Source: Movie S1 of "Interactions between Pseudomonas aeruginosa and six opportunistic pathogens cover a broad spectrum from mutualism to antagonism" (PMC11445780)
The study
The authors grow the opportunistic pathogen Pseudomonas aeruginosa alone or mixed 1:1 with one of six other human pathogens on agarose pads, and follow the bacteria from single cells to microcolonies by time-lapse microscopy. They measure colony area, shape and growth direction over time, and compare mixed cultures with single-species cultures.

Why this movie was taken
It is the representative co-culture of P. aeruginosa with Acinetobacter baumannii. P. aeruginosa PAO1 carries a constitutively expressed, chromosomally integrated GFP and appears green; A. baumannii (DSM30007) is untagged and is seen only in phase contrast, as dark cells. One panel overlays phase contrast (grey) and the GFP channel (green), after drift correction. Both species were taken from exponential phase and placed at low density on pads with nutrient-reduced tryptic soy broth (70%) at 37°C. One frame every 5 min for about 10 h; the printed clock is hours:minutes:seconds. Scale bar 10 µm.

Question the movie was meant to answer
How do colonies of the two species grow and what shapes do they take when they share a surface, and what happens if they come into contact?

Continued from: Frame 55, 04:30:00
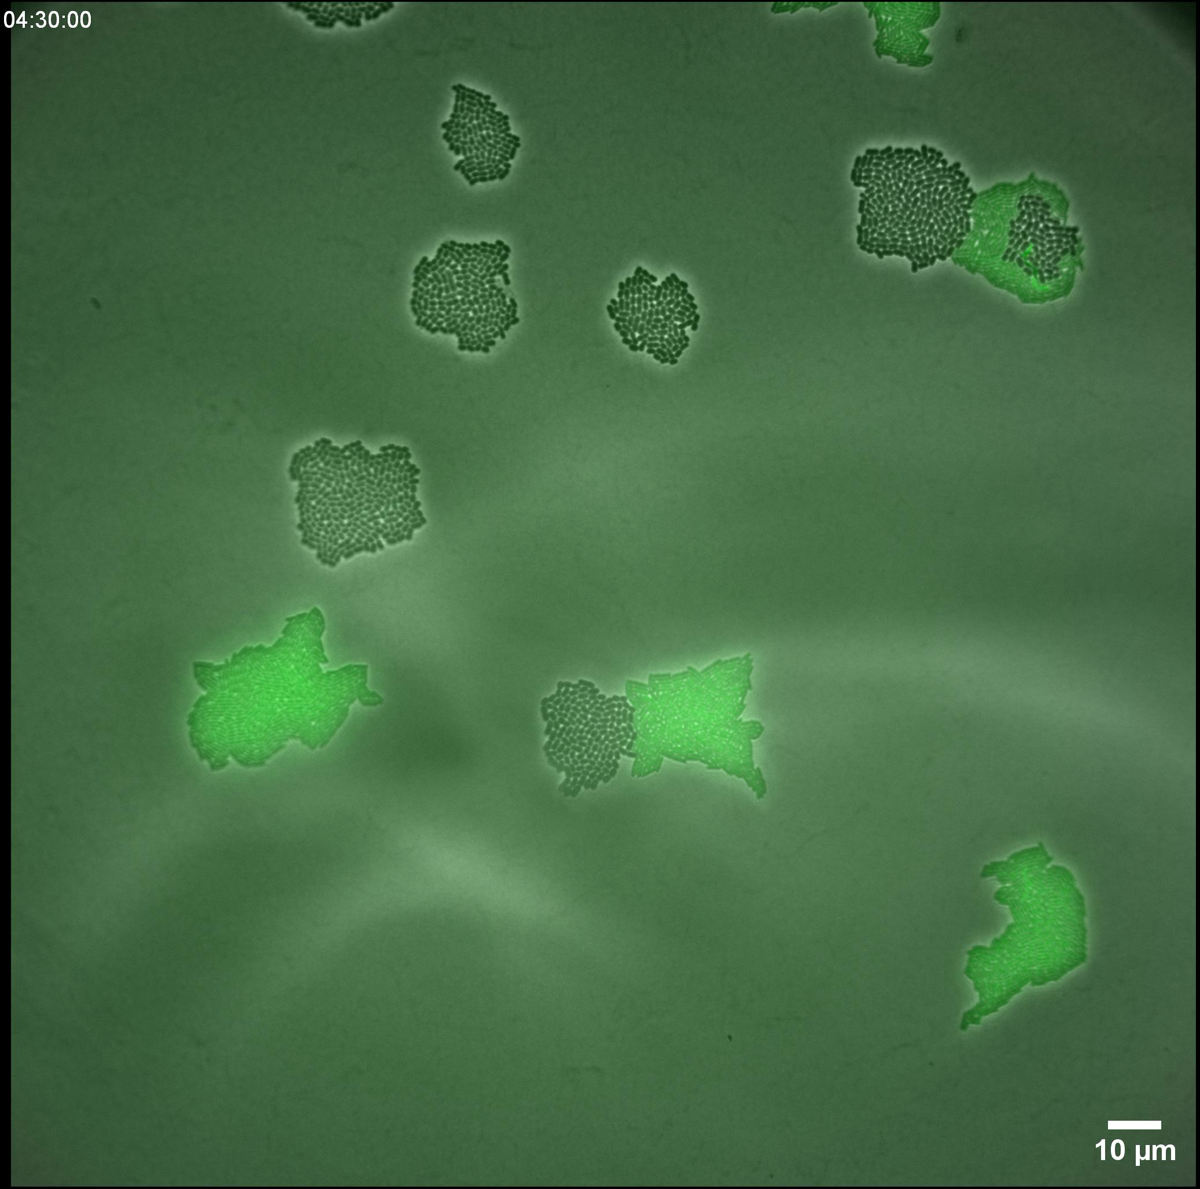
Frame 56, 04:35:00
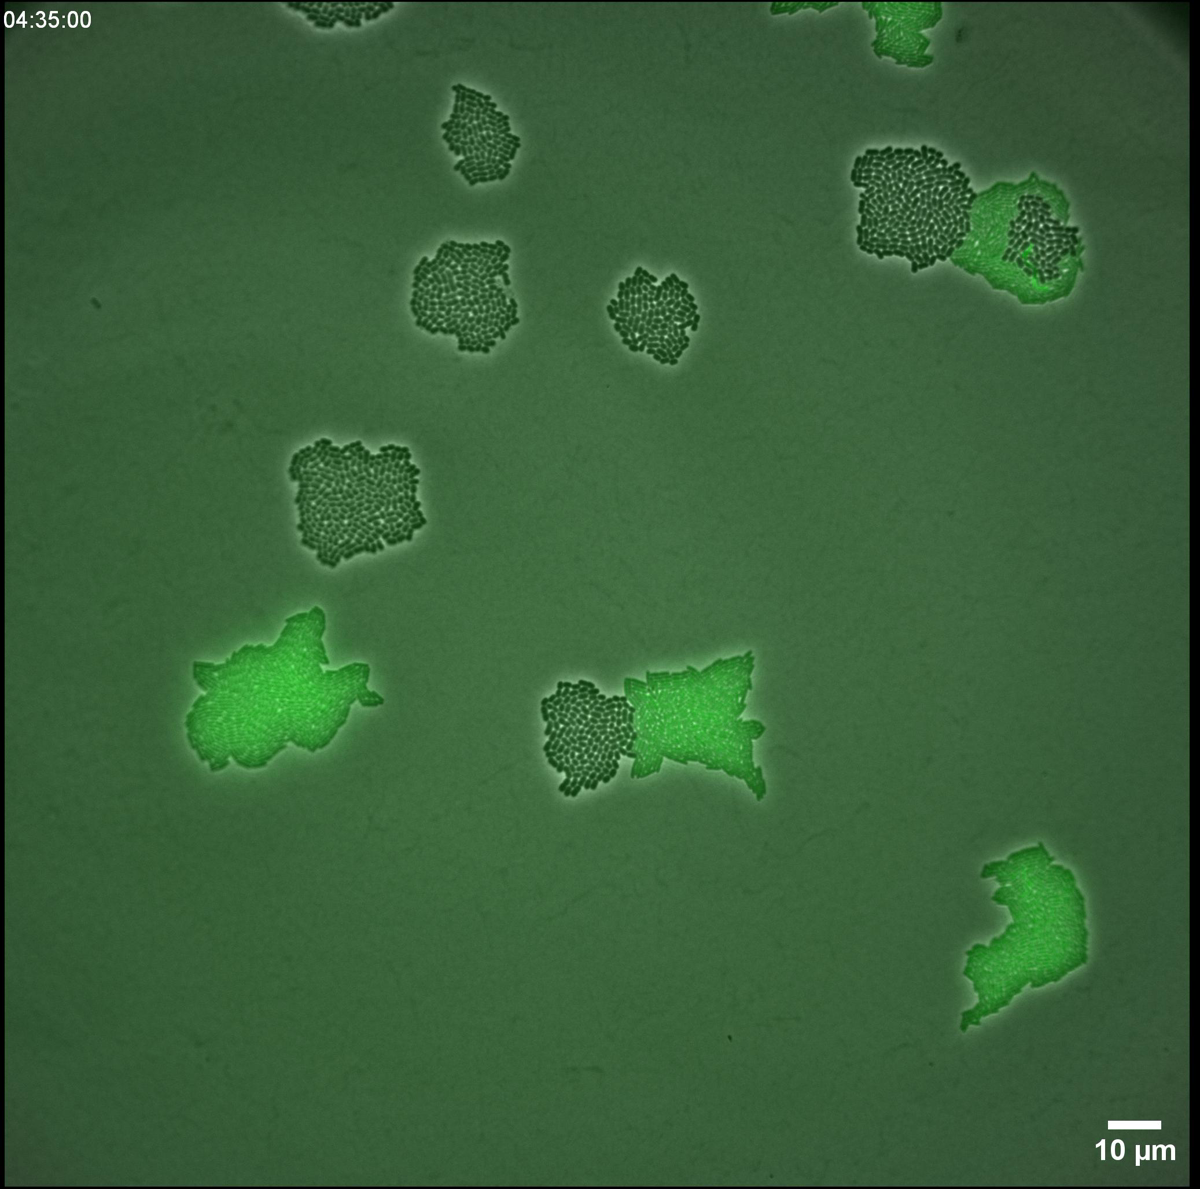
*P. aeruginosa* keeps growing slowly and *A. baumannii* stays arrested, with no new contact or visible lysis. The haze has cleared, and the *A. baumannii* cells at the second contact are again as phase-dark and sharply outlined as those in isolated patches, in the same arrangement. Their paleness at 04:30 was therefore optical, and touching *P. aeruginosa* has not visibly damaged them, although intact outlines do not prove viability.

*P. aeruginosa* edges shift by only a fraction of a micrometre, as expected for five minutes at a 90–110 minute doubling time. At the second contact, the free corners creep outward and the upper end of the front leans very slightly farther over the *A. baumannii* shoulder while the shared border holds. This fits growing rods being steered around an immobile patch, but the step is too small to confirm wrapping. *P. aeruginosa* around the first-contact cluster shows no clear change.

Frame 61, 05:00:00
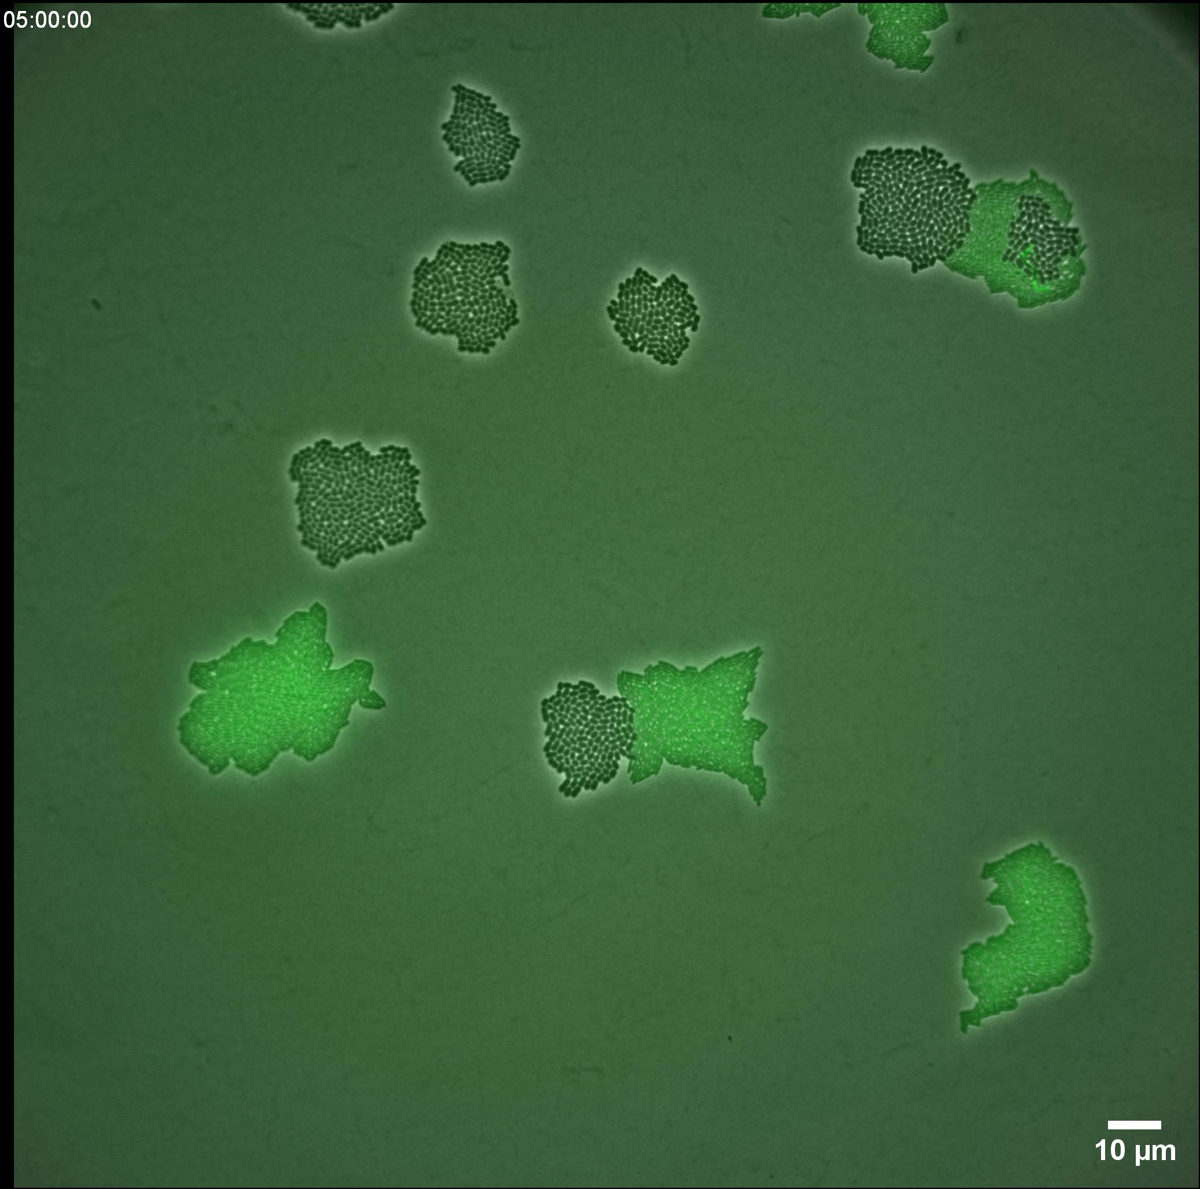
P. aeruginosa is now slowing as well, though it still outgrows the arrested A. baumannii. Its colonies gain about 13% in area over 25 minutes, where an 80-minute doubling time would give nearly 25%; doubling now takes roughly two and a half hours. Because separate colonies slow together, a shared limit such as falling oxygen or nutrients seems likely, although crowding or cells beginning to overlap could hide some growth.

The remaining growth pushes P. aeruginosa flanks outward and partly fills a cleft beside one of its side prongs. At the second contact, the upper end of the front advances about another micrometre over the A. baumannii shoulder while the shared border holds. This now supports deflection around the patch, though not yet enclosure. The P. aeruginosa band around the first-contact cluster widens slightly on its free side and closes the last holes toward the large A. baumannii patch.

A. baumannii stays phase-dark and in place, touched or isolated, so there is still no visible contact-dependent lysis.

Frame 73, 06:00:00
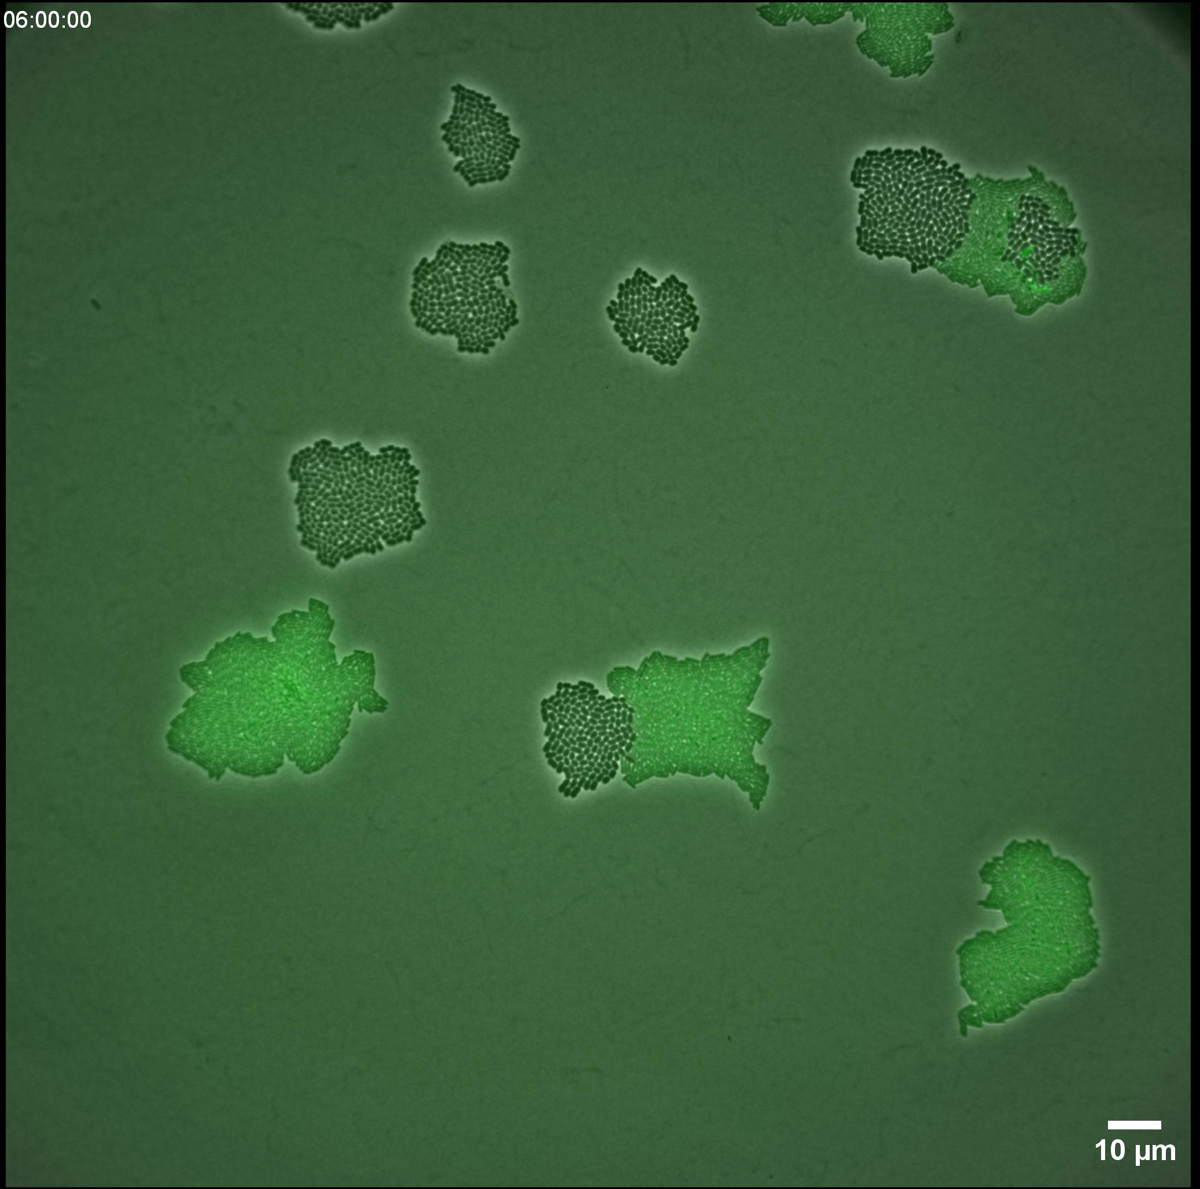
P. aeruginosa is slowing further toward the growth arrest that A. baumannii reached earlier. Its colonies add about 20% in area over the hour, and still about 5% in the last 20 minutes, so doubling now takes close to four hours. A shared limit such as oxygen or nutrients still fits best, with P. aeruginosa probably tolerating the decline longer, but inhibition of A. baumannii by a diffusible product is not excluded.

A small, bright GFP patch appears inside the free P. aeruginosa colony with the hooked tip. Crowded rods there are probably buckling upward and overlapping, so spread in area now slightly underestimates growth.

At the second contact, the P. aeruginosa front curls about 2 µm farther over the A. baumannii shoulder and fills space at its other end, where a protruding A. baumannii cell begins to be tilted by the rods pressing on it; the rest of the shared border holds. At the first contact, the rods wedged among the enclosed cells stay bright while the surrounding band dims, as expected if they hardly grow. A. baumannii remains phase-dark, without visible lysis.

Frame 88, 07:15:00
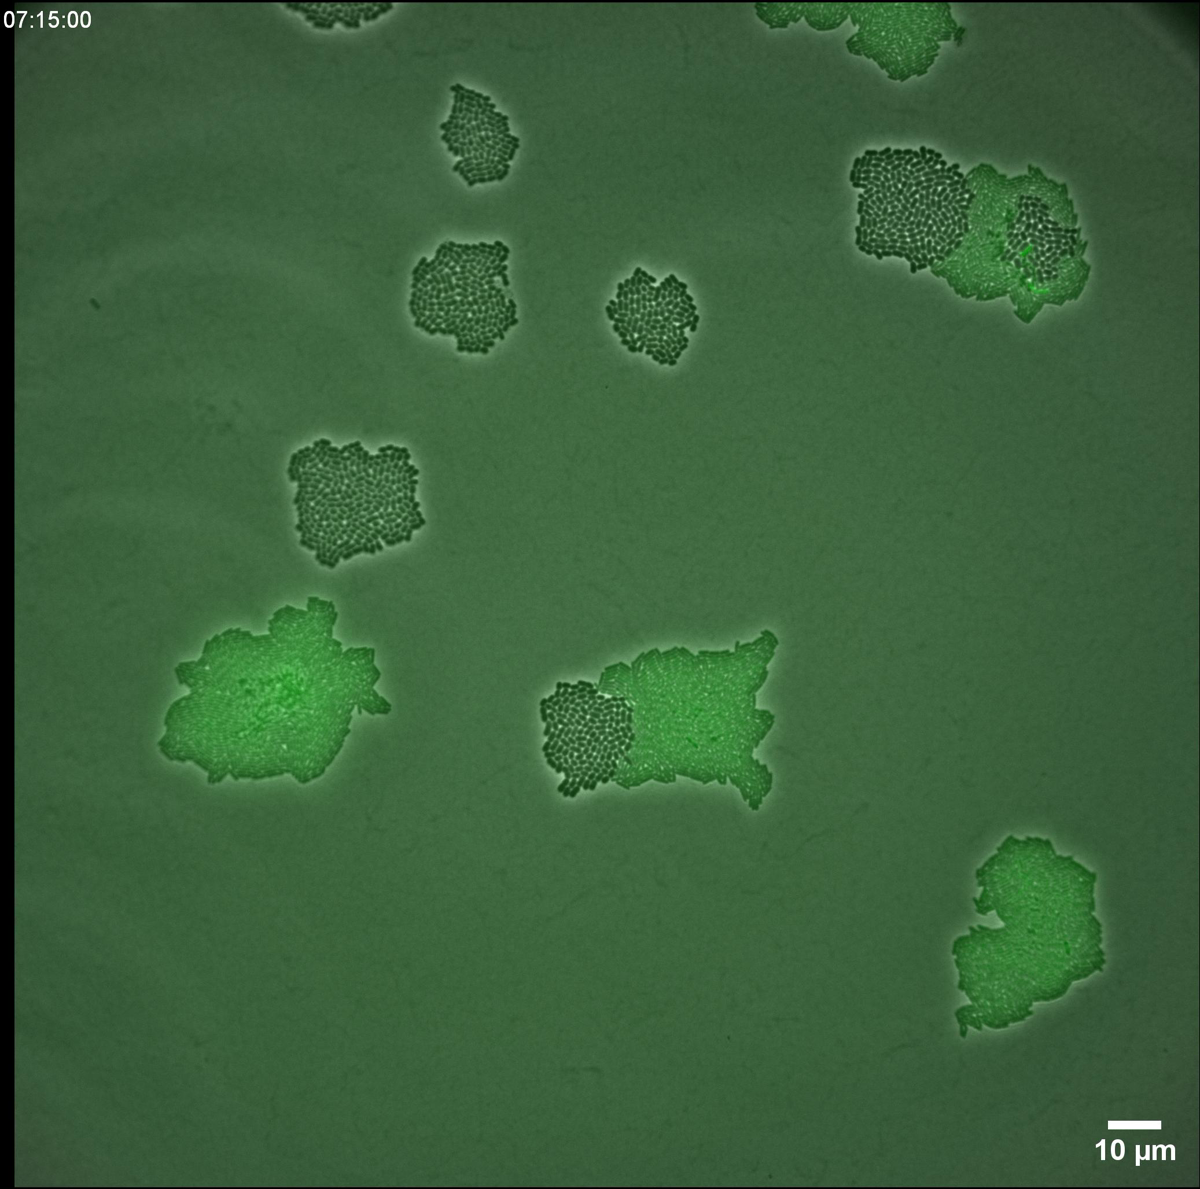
P. aeruginosa is still growing, but only slowly, while A. baumannii remains fully arrested. The free P. aeruginosa colonies gain about 13–14% in area over 75 minutes, so an area doubling would now take six to eight hours. Most of this goes into smoothing outlines: the cleft beside the hooked tip largely closes and the notch of the crescent colony narrows, as expected when crowded rods push into unoccupied surface.

In the hooked-tip colony, the bright GFP patch becomes broader and mottled. This supports buckling into a second layer at the crowded centre, so area increasingly underestimates growth.

At the second contact, both ends of the P. aeruginosa front advance roughly 1–2 µm around the A. baumannii patch. One protruding A. baumannii cell at the border turns and is surrounded, so the pressing rods can move an exposed edge cell, but the rest of the border holds and wrapping remains partial. The band around the first-contact cluster bulges slightly outward. Other A. baumannii cells stay phase-dark and in place, touched or isolated. Hours of contact have therefore caused no visible lysis, although viability and inhibition by a diffusible product remain untested here.

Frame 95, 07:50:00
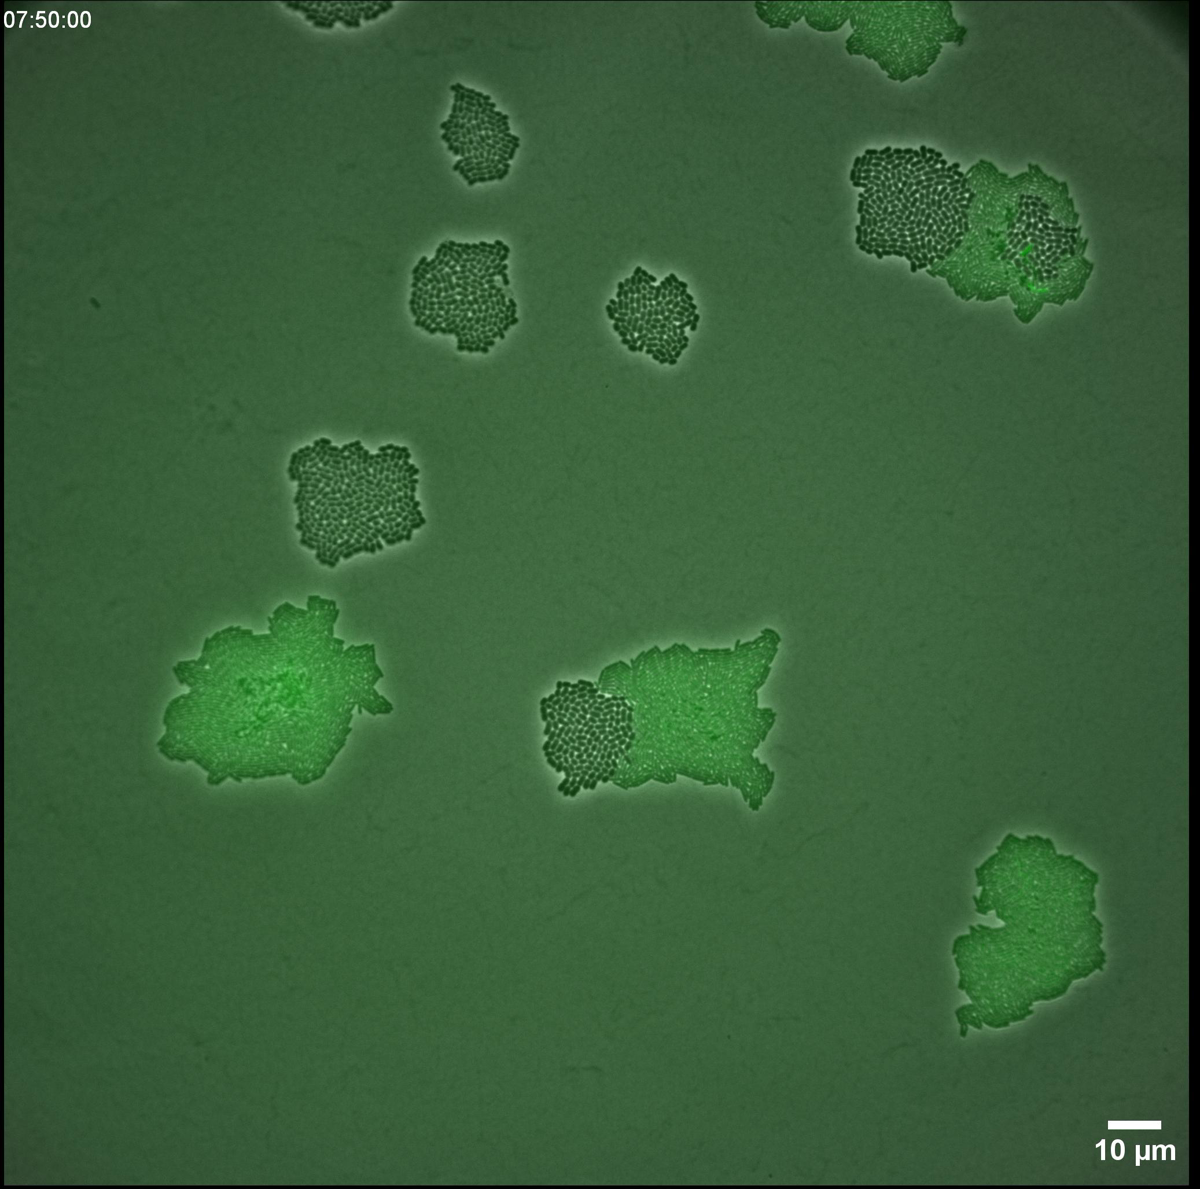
P. aeruginosa has nearly joined A. baumannii in growth arrest. Its colonies keep almost the same outlines for 35 minutes, with corners and flanks advancing by only about half a micrometre and area rising by perhaps 2–4%. That fits an area doubling time of many hours, and the slowing in touched and free colonies alike still points to a shared limit such as oxygen or nutrients.

In the hooked-tip P. aeruginosa colony, the mottled GFP patch persists and looks slightly more extensive. This supports rods lying over one another at the crowded centre, so some growth or rearrangement probably continues out of the plane. The crescent colony's notch narrows only marginally.

At the second contact, the P. aeruginosa front does not measurably advance around A. baumannii, so wrapping has stalled as the growth that drives it fades. A. baumannii remains phase-dark and in place in every patch, including the enclosed cluster, with no visible lysis.

